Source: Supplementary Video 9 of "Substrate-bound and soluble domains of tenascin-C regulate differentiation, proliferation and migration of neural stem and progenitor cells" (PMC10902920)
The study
The authors grow neural stem/progenitor cells from the cortex of embryonic day 13 mice as neurospheres, dissociate them, and test how pieces of the matrix protein tenascin-C, fused to a human antibody Fc fragment and given either as a coating or dissolved in the medium, affect differentiation, proliferation and migration.

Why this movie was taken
It is the example for one dissolved fragment, A124BCD (all six alternatively spliced fibronectin type III domains), at 25 µg/ml. Cells sit on poly-L-ornithine in neurosphere medium with EGF, FGF2 and heparin (proliferation conditions). Companion movies show other fragments and a PBS control. Single panel, transmitted light (phase-contrast appearance), no fluorescent marker; the green mark is a manually drawn track of migrated distance. Filming began about 2 h after seeding, one picture every 6 min for 96 h; about half of the file's 961 frames seem to be repeats, so the spacing of distinct frames is unsure. No clock or scale bar is visible in the first and last frames; scale in this reduced file is unknown.

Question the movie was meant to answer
How far do the cells move over four days with this soluble fragment, and how does that compare with other fragments and the control?

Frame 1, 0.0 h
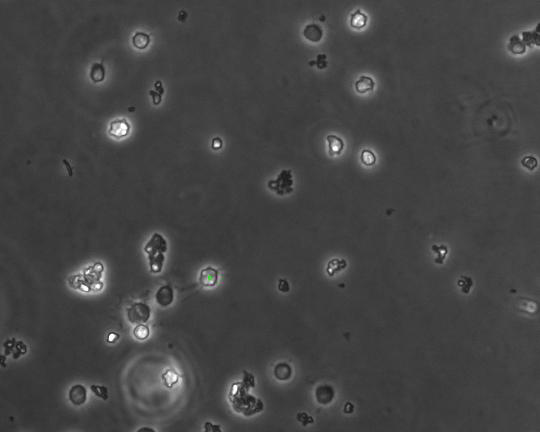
These are cortical neural stem/progenitor cells from embryonic day 13 mice, a population that in the embryo includes radial glia dividing and living amid tenascin-C-rich matrix. Dissociated from neurospheres, each cell must survive alone, attach and rebuild its processes. Poly-L-ornithine holds cells mainly by charge rather than by a specific receptor, while EGF and FGF2, the latter helped by heparin to engage its receptor, favour survival and division over differentiation. The A124BCD fragment is dissolved rather than coated, so it probably acts as a ligand at the cell surface more than as a foothold, although some could adsorb to the substrate. The movie asks how far cells travel under this signal; one cell already carries the starting point of its track.

About 2 h after seeding, the cells are sparse and barely spread. Many are rounded and refractile, so still thick, and several have scalloped edges that suggest early protrusion or blebbing. Faint, thin strands run from the tracked cell toward a phase-dark neighbour, possibly its first processes. The smooth, phase-dark round bodies could have lost membrane integrity during dissociation, or could be intact cells that are swollen or not yet refractile after it; darkness alone does not show death. The granular clumps look like dead-cell remnants or aggregated material. One still image cannot show migration or a fragment effect.

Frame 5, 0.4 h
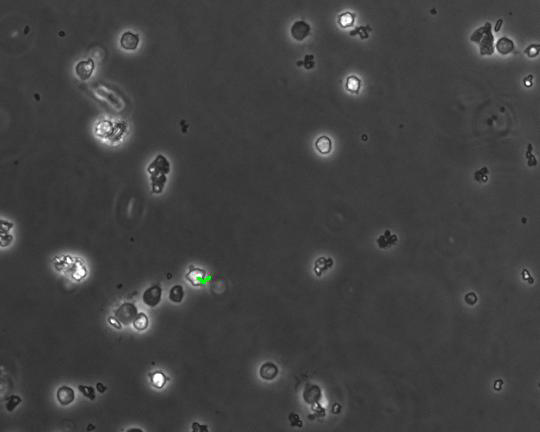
The cells that have gained hold on poly-L-ornithine are testing their surroundings but have not begun to migrate. The tracked cell and most single cells, including phase-dark ones, shift together by a similar amount, so the whole field drifted; the early track therefore records mostly drift rather than crawling. Relative to its attached neighbours, the tracked cell stays essentially in place.

Its outline does change, from nearly round to scalloped with short points, and the spiky cell below it also reshapes its edge. Cortical actin is probably driving these protrusions or blebs before adhesions can transmit traction. The strands I tentatively called its first processes have gone, so they were either transient or unattached material.

Granular clumps move independently or vanish, and at least one small bright cell leaves the field's attached set, showing that many bodies are still loosely held or floating. A phase-dark body now beside the tracked cell probably settled or drifted there. No fragment effect can be inferred yet.

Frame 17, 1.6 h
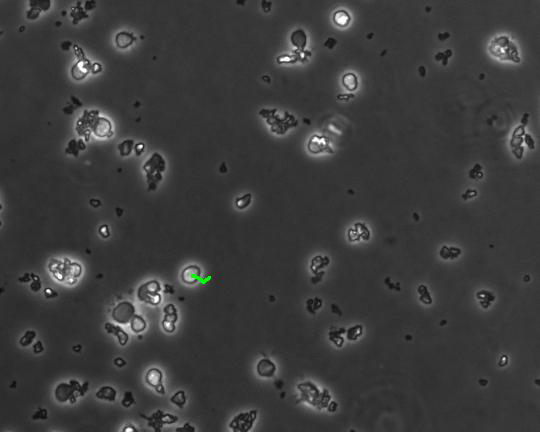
The attached cells are still rounded and have not begun to crawl. The tracked cell loses its scalloped points and is nearly smooth by about 1.0 h, briefly becoming teardrop-shaped before rounding again. Its early protrusions or blebs therefore did not mature into stable processes, probably because cortical tension pulled them back before adhesions could anchor them. Its displacement still matches the small common shift of its attached neighbours, so the track remains mostly drift.

The tracked cell and the formerly spiky cell below it also become less refractile by the end. This could reflect slight flattening, but swelling or early loss of membrane integrity would look similar. The second cell gains a short projection that could be a bleb, a process or a stuck fragment.

Meanwhile, small angular clumps accumulate and shift position, some lodging against cells; proliferation could not produce them this quickly. They are probably settling from the suspension, as debris of the dissociation or as aggregated material from the added preparation. The PBS companion field stays almost free of such pieces over the same hours, so they are not simply part of plating these cells. No effect of A124BCD on cell behaviour can be separated from ordinary post-seeding recovery.

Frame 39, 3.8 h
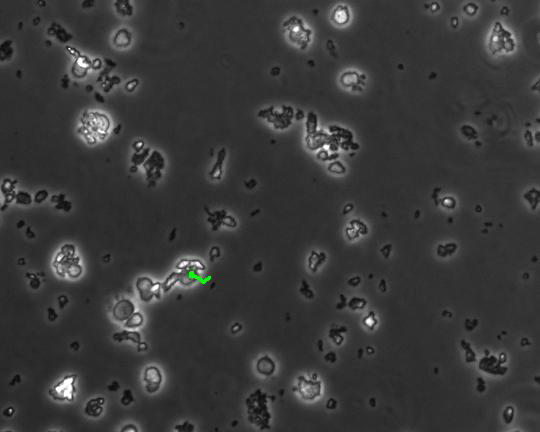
The cells remain in place while changing surface shape and gathering neighbouring material, so adhesion is still running ahead of migration. The tracked cell gains a bright, angular cap by 2.0 h that changes shape repeatedly; by 3.8 h a greyer rounded body lies beneath pale pieces, with an elongated piece reaching toward its neighbour. These are probably adherent fragments being shifted by the cell's cortex, although blebs or a new process could look similar. Its track barely lengthens.

Clumps that lay beside other cells now cover them, and the cell below the tracked one turns angular, bulges and rounds again. Such repeated reshaping suggests active actomyosin. Other neural progenitors can engulf debris, but uptake is not resolved here.

The phase-dark bodies do not behave like corpses. Two keep their smooth outline but slowly gain refractility, the isolated one roughly doubling its contrast between 1.6 and 3.8 h, as expected if intact cells are recovering volume and thickness. Others turn bright and jagged as material gathers on them, one between 2.7 and 3.4 h. No division is evident, and without the control no fragment effect can be assigned.

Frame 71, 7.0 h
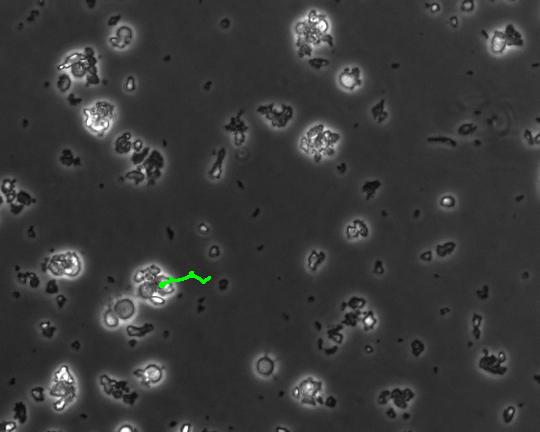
The tracked cell now makes its first real displacement, moving toward its attached neighbour while that neighbour and the smooth phase-dark body beyond it stay almost in place, so drift cannot explain this stretch of track. It covers nearly two cell widths, about half of that before 4.4 h, and then slows as the two bodies close into a compact cluster. The cell is probably pulling itself along a short adhesive bridge, where the elongated piece lay, rather than crawling as a polarised cell. The pale fragments travel with it and keep rearranging, so they are bound to its surface.

Other cells also aggregate: two near the top edge merge into one cluster, and a small cell slides around the phase-dark body. Cell-cell adhesion probably outcompetes the weak grip of poly-L-ornithine, as expected of neurosphere-forming progenitors.

The cell below rounds up brightly at 4.9 h but becomes irregular again without visible daughters, suggesting transient contraction rather than division. Without the control, none of this can be assigned to A124BCD.

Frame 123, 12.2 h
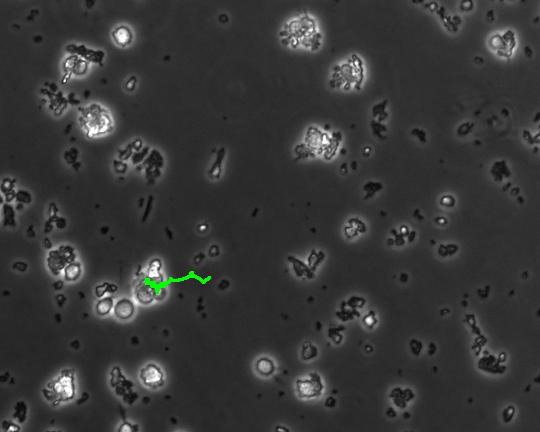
The tracked cell has stopped making headway and is now rearranging inside its cluster. Its track doubles back, first toward the small cell's side until about 9.6 h, then toward the opposite side by 11.3 h, all within roughly a cell width. The nearby round body that began phase-dark stays put, so this is not drift; the tracked cell is probably held by its neighbours while cortical contractions shuffle it, although the exact body being followed is hard to identify among overlapping cells and debris.

That round neighbour meanwhile gains a bright rim, its contrast more than doubling between 7.8 and 12.2 h, and the isolated phase-dark cell brightens too. Both therefore look like intact progenitors recovering after dissociation rather than dead cells.

Clumps are repeatedly remodelled on cell surfaces. To the left of the cluster, a smooth rounded lobe emerges from a granular mass from 8.7 h and lies distinct beside it by 12.2 h. This looks more like a cell shifting its debris coat to one side than division, since the two parts are unlike. The small cell beside the round body likewise moves partly clear of its pieces.

Near the top, two cells approach closely at 10.5 h and part again, so contact need not lead to stable aggregation. No polarised crawling is visible yet.

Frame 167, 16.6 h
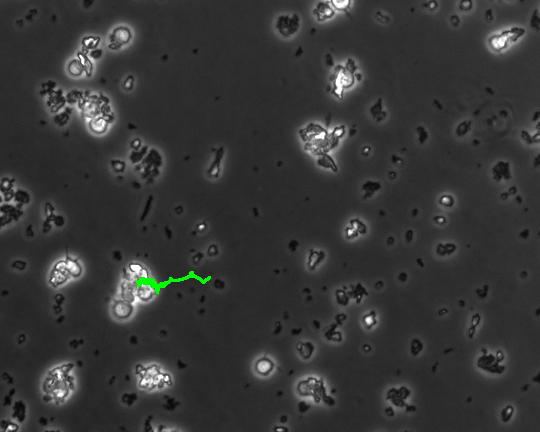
The tracked cell still makes no net headway, its track thickening into a knot, while its cluster compacts around it. The small cell on the far side of the phase-dark body first gathers its clump onto itself, then by 14.4 h the gap closes and it appears to have slipped between that body and the tracked cluster. The phase-dark body barely moves, so the shift is local and probably driven by cell-cell adhesion and cortical contraction; overlap makes individual identities uncertain.

Cells also collect and redistribute debris. The cell below the cluster acquires a granular coat by 13.7 h, just as the adjacent dark clump disappears, suggesting active capture rather than settling alone. In the neighbour to the left, a smooth lobe is alternately covered and exposed, on different sides, which supports a cell turning or moving its coat rather than dividing. Whether debris is engulfed remains unresolved.

Near the upper edge, a coated cell appears to wander more than its own width and back, without an obvious leading process. There is still no clear division, and no fragment effect can be assigned.

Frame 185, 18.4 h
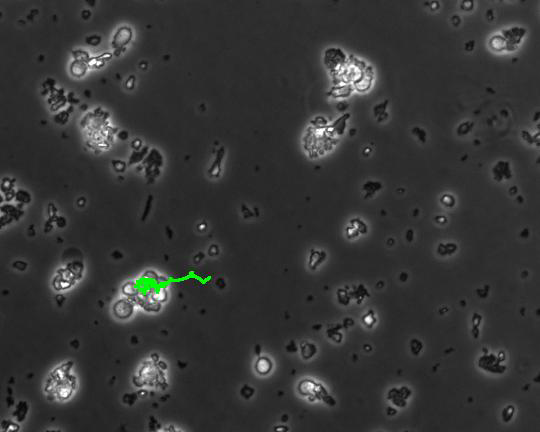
Cells are still joining by contact, while one appears to be dying. Near the upper edge, a coated cell comes in from the border and meets its neighbour at about 17.8 h through a narrow bridge of material. By 18.1 h the two have pulled into one compact cluster, probably through cell-cell adhesion and actomyosin contraction. Just below, a tapered fragment swings around its host cell's edge, back and forth, which fits cortical movement dragging the coat.

In the cell left of the tracked cluster, the smooth lobe loses its bright rim between 17.5 and 17.8 h and becomes a grey ghost by 18.4 h, while the granular part remains. That points to membrane rupture of a cell or large bleb, so my earlier reading of this lobe as a healthy cell shifting its coat is now less certain.

The tracked cell only thickens its knot of track. Several rounded profiles now stand out in its cluster, but they could be uncovered cells, blebs or daughters, and no cleavage is seen. A fragment effect remains unassignable.

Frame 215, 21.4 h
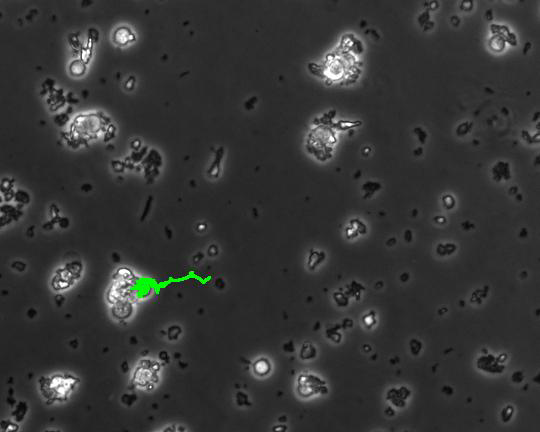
The attached cells remain highly contractile but travel little, and the tracked cluster reorganises abruptly. It keeps a similar outline until 20.9 h; by 21.4 h its bright lobes have been drawn toward the side away from the old track, while the grey rounded body at its base stays put. Rapid actomyosin contraction and loss of a contact probably caused this, but overlap hides which body is tracked.

The cell left of the two upper clusters stretches only briefly: it lengthens by 20.0 h, is most elongated near 20.4 h and has shortened again by 21.2 h. What lasts is the clearing of its surface, since a smooth centre stays exposed with debris pushed to the rim. This fits a cell pulling its coat aside, or two abutting cells shifting; no cleavage is visible.

In the lower of the two upper clusters, tapered points multiply by 19.9 h, then swing and fold. They could be adherent fragments or short-lived protrusions, so my earlier coat-dragging reading was too firm. Beside the tracked cluster, the ghost fades, supporting membrane rupture. No fragment effect can be assigned.

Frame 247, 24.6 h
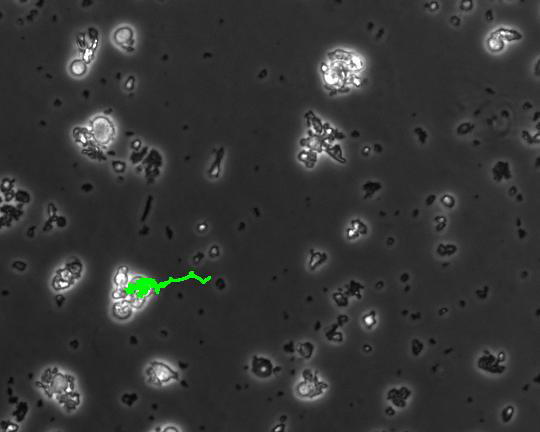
One progenitor that seems to polarise is more likely dying. The smooth round cell to the right of the cell below the tracked cluster, one of the bodies that began phase-dark and slowly became refractile, brightens and contracts by 21.9 h, then becomes a spindle with a process at each end by 22.5 h. By 23.5 h it has rounded again, and by 24.6 h it is dark, granular and without its halo. Neural progenitors in other phase-contrast movies round up and become bright before dying [PMC6078350], so the spindle may be a contracting cell still tethered at two points rather than one starting to migrate; membrane rupture probably followed.

The upper-left cell sweeps its coat around its surface and takes up the neighbouring dark clump by about 23 h, then gathers the material on one side, leaving a smooth, round body. This favours one motile cell over two abutting cells. The cell below the tracked cluster also sheds or displaces its coat and ends tapered, perhaps beginning to polarise.

The tracked cluster keeps reshuffling its lobes without net travel. No division is evident, and neither the death nor the surface activity can be assigned to A124BCD.

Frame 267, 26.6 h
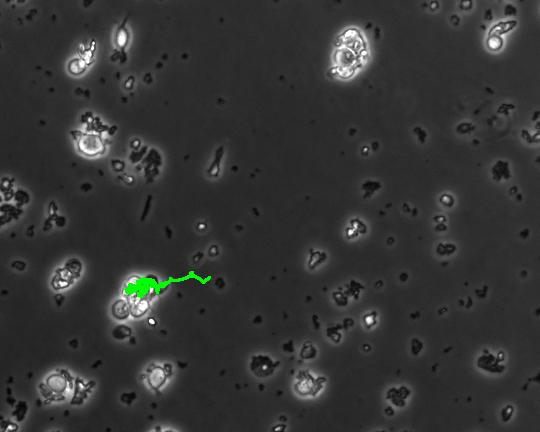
The progenitors' grip remains weak, and only one cell takes a polarised shape. The lower of the two upper clusters swings its tapered points until about 25.6 h, draws into a compact body by 26.0 h and is gone by 26.4 h, leaving no remnant while nearby debris stays in place. It most likely lost adhesion and floated off, since the upper cluster does not grow by anything like the missing area, which argues against fusion.

Near the top left, a smooth round cell contracts into a small, very bright sphere at 26.2 h and then stretches into a bright spindle, with a thin process at one end and a dark clump at the other by 26.6 h. This resembles the bipolar form of migrating progenitors, but the same order of contraction then spindle preceded death in the earlier case. The tapered cell below the tracked cluster has rounded again, so it was not polarising lastingly.

The tracked cluster clears much of its coat, exposing several smooth round bodies, and a dark body lies beside it from 25.9 h. Daughters are possible, but no cleavage is seen, and the track gains no distance.

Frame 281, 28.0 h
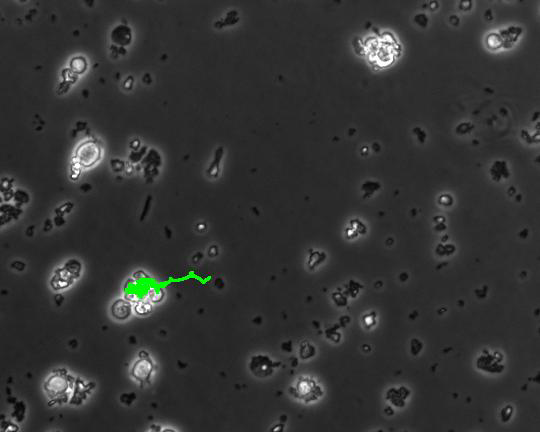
Polarising again ends in apparent death: the spindle-shaped cell near the top left keeps its thin process until 26.8 h, rounds up by 27.1 h, and is a dark, granular body without a halo by 27.5 h, remaining so at 28.0 h. This repeats the earlier spindle's sequence, so here a bipolar shape may reflect a stretched, poorly anchored cell more than the onset of migration. Loss of membrane integrity probably explains the lost halo.

The remaining upper cluster moves most of its own width to the right while nearby debris stays put, fastest between 26.8 and 27.1 h. Tapered points trail at its rear until 27.8 h, then shorten as it compacts into a lobed cluster. They may be retracting processes or dragged fragments; the jump suggests contraction and adhesion release.

Elsewhere, cells swing their coats from side to side. The dark body leaves the tracked cluster's edge and its lobes reshuffle, but its track gains no distance. No cleavage is evident.

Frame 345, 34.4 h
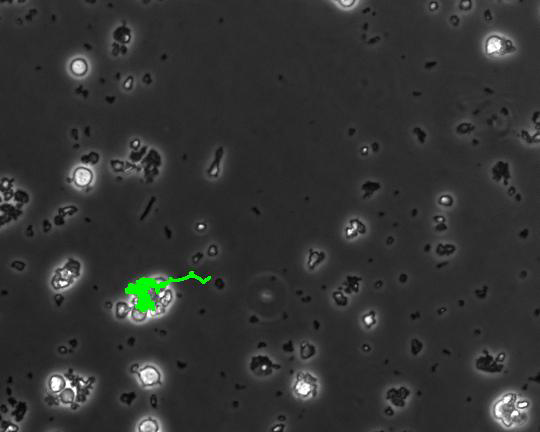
The progenitors are shedding their debris coats and in places letting go of the substrate, and two of them most likely divide. The upper-left cell, which had widened by about a third since the start, is one smooth oval body at 28.6 h and two round bodies at 28.8 h, their combined volume close to the parent's if they are spheres. So fast a split of a single smooth outline fits cytokinesis better than separation of abutting cells. The smaller, brighter body turns dark where it lies by 30.8 h, so one presumed daughter dies within about 2 h, while the other stays round and bright. In the lower-left corner, one large round cell at 33.4 h is replaced by two similar, smaller ones at 33.6 h, again as expected of division, although the furrow itself falls between frames.

The upper cluster rearranges, stretches by 30.1 h and is already leaving the field by 30.4 h while nearby debris stays put, suggesting partial detachment more than crawling. A cluster newly present at the lower right could have crawled in or drifted down.

The tracked cell shifts about a cell width toward its cluster's base by 29.1 h, then mostly shuffles: local rearrangement, not sustained migration.

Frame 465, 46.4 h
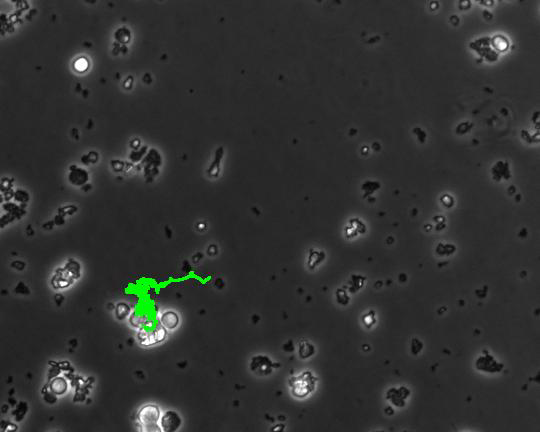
The progenitors now differ sharply in fate: a few relocate or cluster, while others die where they sit. The tracked cell shifts roughly a cell width farther from its cluster's old position, mostly between 44.4 and 46.4 h, while the small grey cell beside it stays put, so this is not drift. The cluster compacts brightly by 42.4 h and then loosens into separate round cells, probably as contraction gives way to weaker cell-cell contact.

The cell below the cluster is met by a newcomer: a two-lobed body appears nearby at 35.2 h, and by 35.4 h a larger smooth cell is pressed against it. The two turn about each other and by 37.6 h have shifted together onto the cell at the bottom edge. A dark, granular body appears in that group by 44.4 h, suggesting that one member died.

Both presumed divisions lose offspring. The surviving upper-left cell contracts and brightens at 39.4 h and is dark by 40.8 h, without drawing out processes, so a clear spindle need not precede death. Of the two lower-left cells, one brightens at 42.4 h and is a dark clump by 44.4 h. The round cell above the upper-left site is now similarly small and bright, which could be pre-death shrinkage or mitotic rounding.

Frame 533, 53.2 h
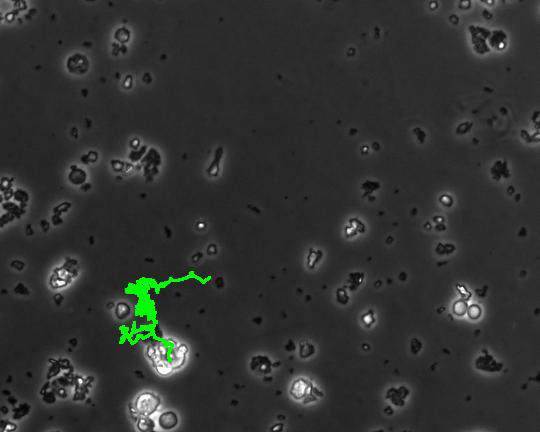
The tracked cluster makes its first clear move as a unit, while several isolated progenitors die. Its round cells shuffle around one another, spread loosely toward the left by 49.8 h and draw into a bright, compact ball by 52.1 h. By 53.2 h the whole ball has shifted about its own width down and to the right, leaving behind the small grey cell that had sat at its edge. Contraction probably strengthened contacts inside the cluster while its grip on the substrate and that neighbour gave way. No leading process is visible, so rolling or partial detachment is as likely as collective crawling.

The bright round upper-left cell dims by 47.5 h and is dark and granular by 48.7 h, so its brightness was pre-death shrinkage rather than successful mitosis. The bright cell at the upper right darkens by 47.5 h. The smooth cell among debris at the lower left, the remaining one of the pair that probably arose by division, darkens by 50.9 h, probably through membrane rupture. Two round cells with a bright fragment, present at the right from 52.4 h, probably drifted in; their pairing alone does not show division.

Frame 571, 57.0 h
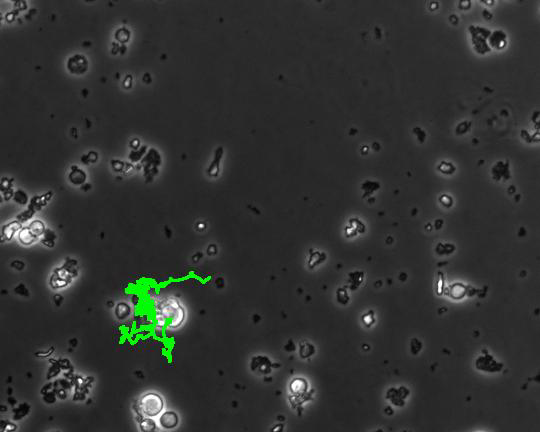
The tracked cluster reverses, so its earlier move was an excursion rather than the start of directed migration. Until 55.7 h it stays near its new site while one large, smooth cell becomes distinct on its outer side. A smaller lobe at its base, clear at 55.1 h, is then drawn in, hidden or lost. Between 55.7 and 57.0 h the cluster returns by about its own width, while the small grey cell stays put, ruling out field drift. Material links the cluster to its old site before the return, so a surviving adhesion may have pulled it back as actomyosin contracted; my earlier suggestion that its grip gave way was too strong.

Elsewhere, two round cells enter at the left edge and rotate around each other, gathering fragments by 57.0 h. In the right-hand pair only one round cell remains clear, leaving loss or overlap possible. The coated cell at the lower centre moves its debris to one side, exposing a smooth body. No cleavage is visible.

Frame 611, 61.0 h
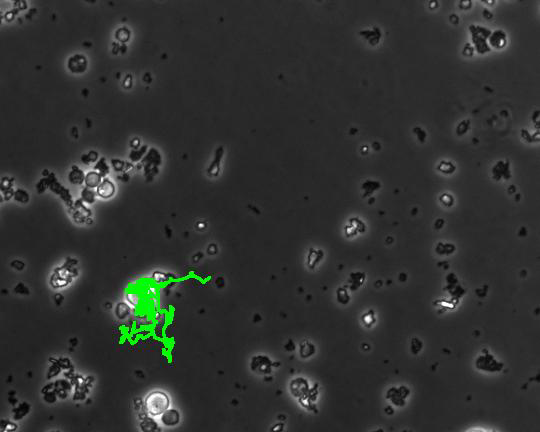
The tracked cluster completes its return by contracting in stages rather than crawling. It stays beside the knot of track until 58.3 h, stretches with a lobe toward its old site by 59.0 h, then shifts about its own width between 59.7 and 61.0 h, ending against the small grey cell, which never moves. Dark pieces trail at its rear at 60.3 h. Pulling on persistent contacts, followed by rear release, fits this better than free rolling, though the track hides much of the cluster.

The pair from the left edge travels faster, jumping several cell widths between 57.7 and 58.3 h with its debris strand, then stopping against an attached granular body. So sudden a move followed by arrest suggests loose attachment and recapture, although contraction along the strand could contribute.

Death continues: the bright lower-centre cell is granular and without its halo by 60.3 h. The round cell at the right is gone by 59.0 h, leaving dark clumps, so it either lysed or detached. No cleavage is visible.

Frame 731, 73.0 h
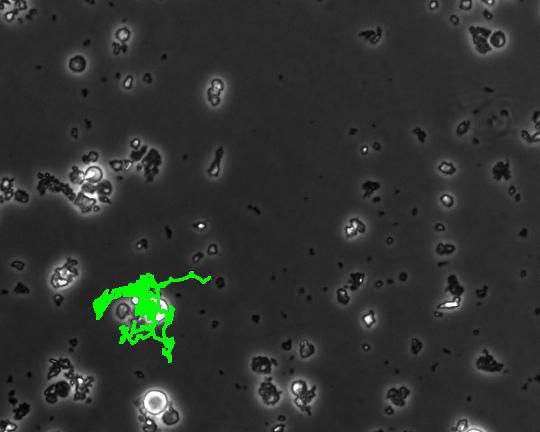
The tracked cluster swings around the small grey cell and back, so the track gains path length but little net displacement. Its bright cell moves from above that neighbour at 63.0 h to its far side by 65.0 h, is back above it at 67.0 h, and lies on its original side by 69.0 h, where the cluster stays. The grey cell holds its place, ruling out field drift; it probably serves as an adhesive pivot while cortical contraction and exchanged contacts move the cluster. My earlier preference for pulling over rolling was therefore too firm.

In the pair from the left edge, one cell stays bright until about 70 h, then is dark and without its halo by 71.0 h, probably through membrane rupture; its partner survives. A small elongated body in mid-field, present since the start and only about half a cell wide, turns from refractile to dark by 63.0 h and is gone by 70–71 h; at that size it is more likely a remnant coming loose than a cell dying. A lobed group near the top, new at 73.0 h, probably drifted in. No cleavage is visible.

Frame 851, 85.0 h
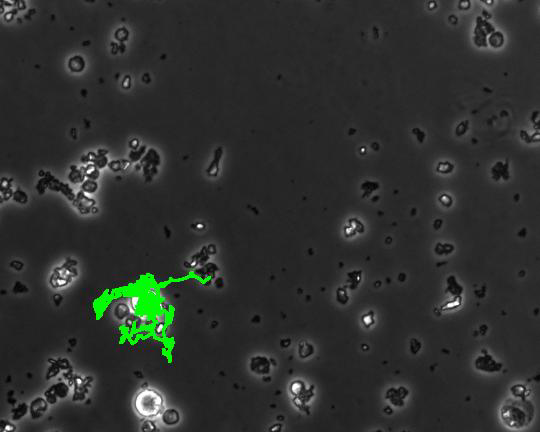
The population keeps shrinking, and the surviving tracked cluster turns on the spot instead of migrating. Its bright part moves from the side away from the small grey cell to lie beside it by 75.0 h, is back on the far side at 83.0 h and beside it again at 85.0 h. The grey cell stays put and the track gains no reach, so cortical contraction and exchanged cell-cell contacts probably still outweigh traction on the substrate.

The last clear survivor of the pair that came from the left edge is bright at 75.0 h but has collapsed among granular remnants by 77.0 h. The large bright cell at the lower-right edge contracts at 81.4 h, draws out into a spindle at 81.8 h and by 82.6 h is a pale ghost with granular contents and no bright halo, the same order of contraction, brief spindle and collapse seen in two earlier deaths. Membrane rupture is the likely end of both. The bright cell at the bottom widens by about a tenth over the interval and becomes more granular, which could be growth, early swelling or unresolved cells inside a small sphere. The lobed group near the top is gone by 75.0 h, consistent with loose attachment. No cleavage is visible.

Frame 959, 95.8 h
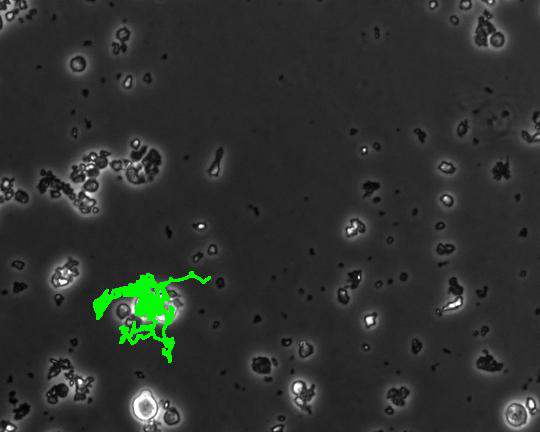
The surviving tracked cluster ends the four days still contractile but anchored. Its bright part stays on the small grey cell's side through 92.2 h, shifting to the base at 86.8 h and the upper edge at 88.6 h, then lies on the far side at 94.0 and 95.8 h. The grey cell does not move, so adhesive pivoting still fits better than directed crawling. The final track is long but densely folded.

The debris clump above the cluster is mostly gone by 86.8 h, either captured or detached. A grey body in the lower-left group disappears, a similar one appears left of the cluster at 90.4 h, and another joins the upper-left aggregate by 92.2 h, possibly one loosely held body drifting. The bottom cell stays bright and changes shape, so is probably alive. The lower-right body condenses into a smaller granular remnant without regaining a bright smooth interior, as expected of a corpse losing its swollen outline.

Few cells survive and no cleavage is visible; only the controls could show whether A124BCD contributes.

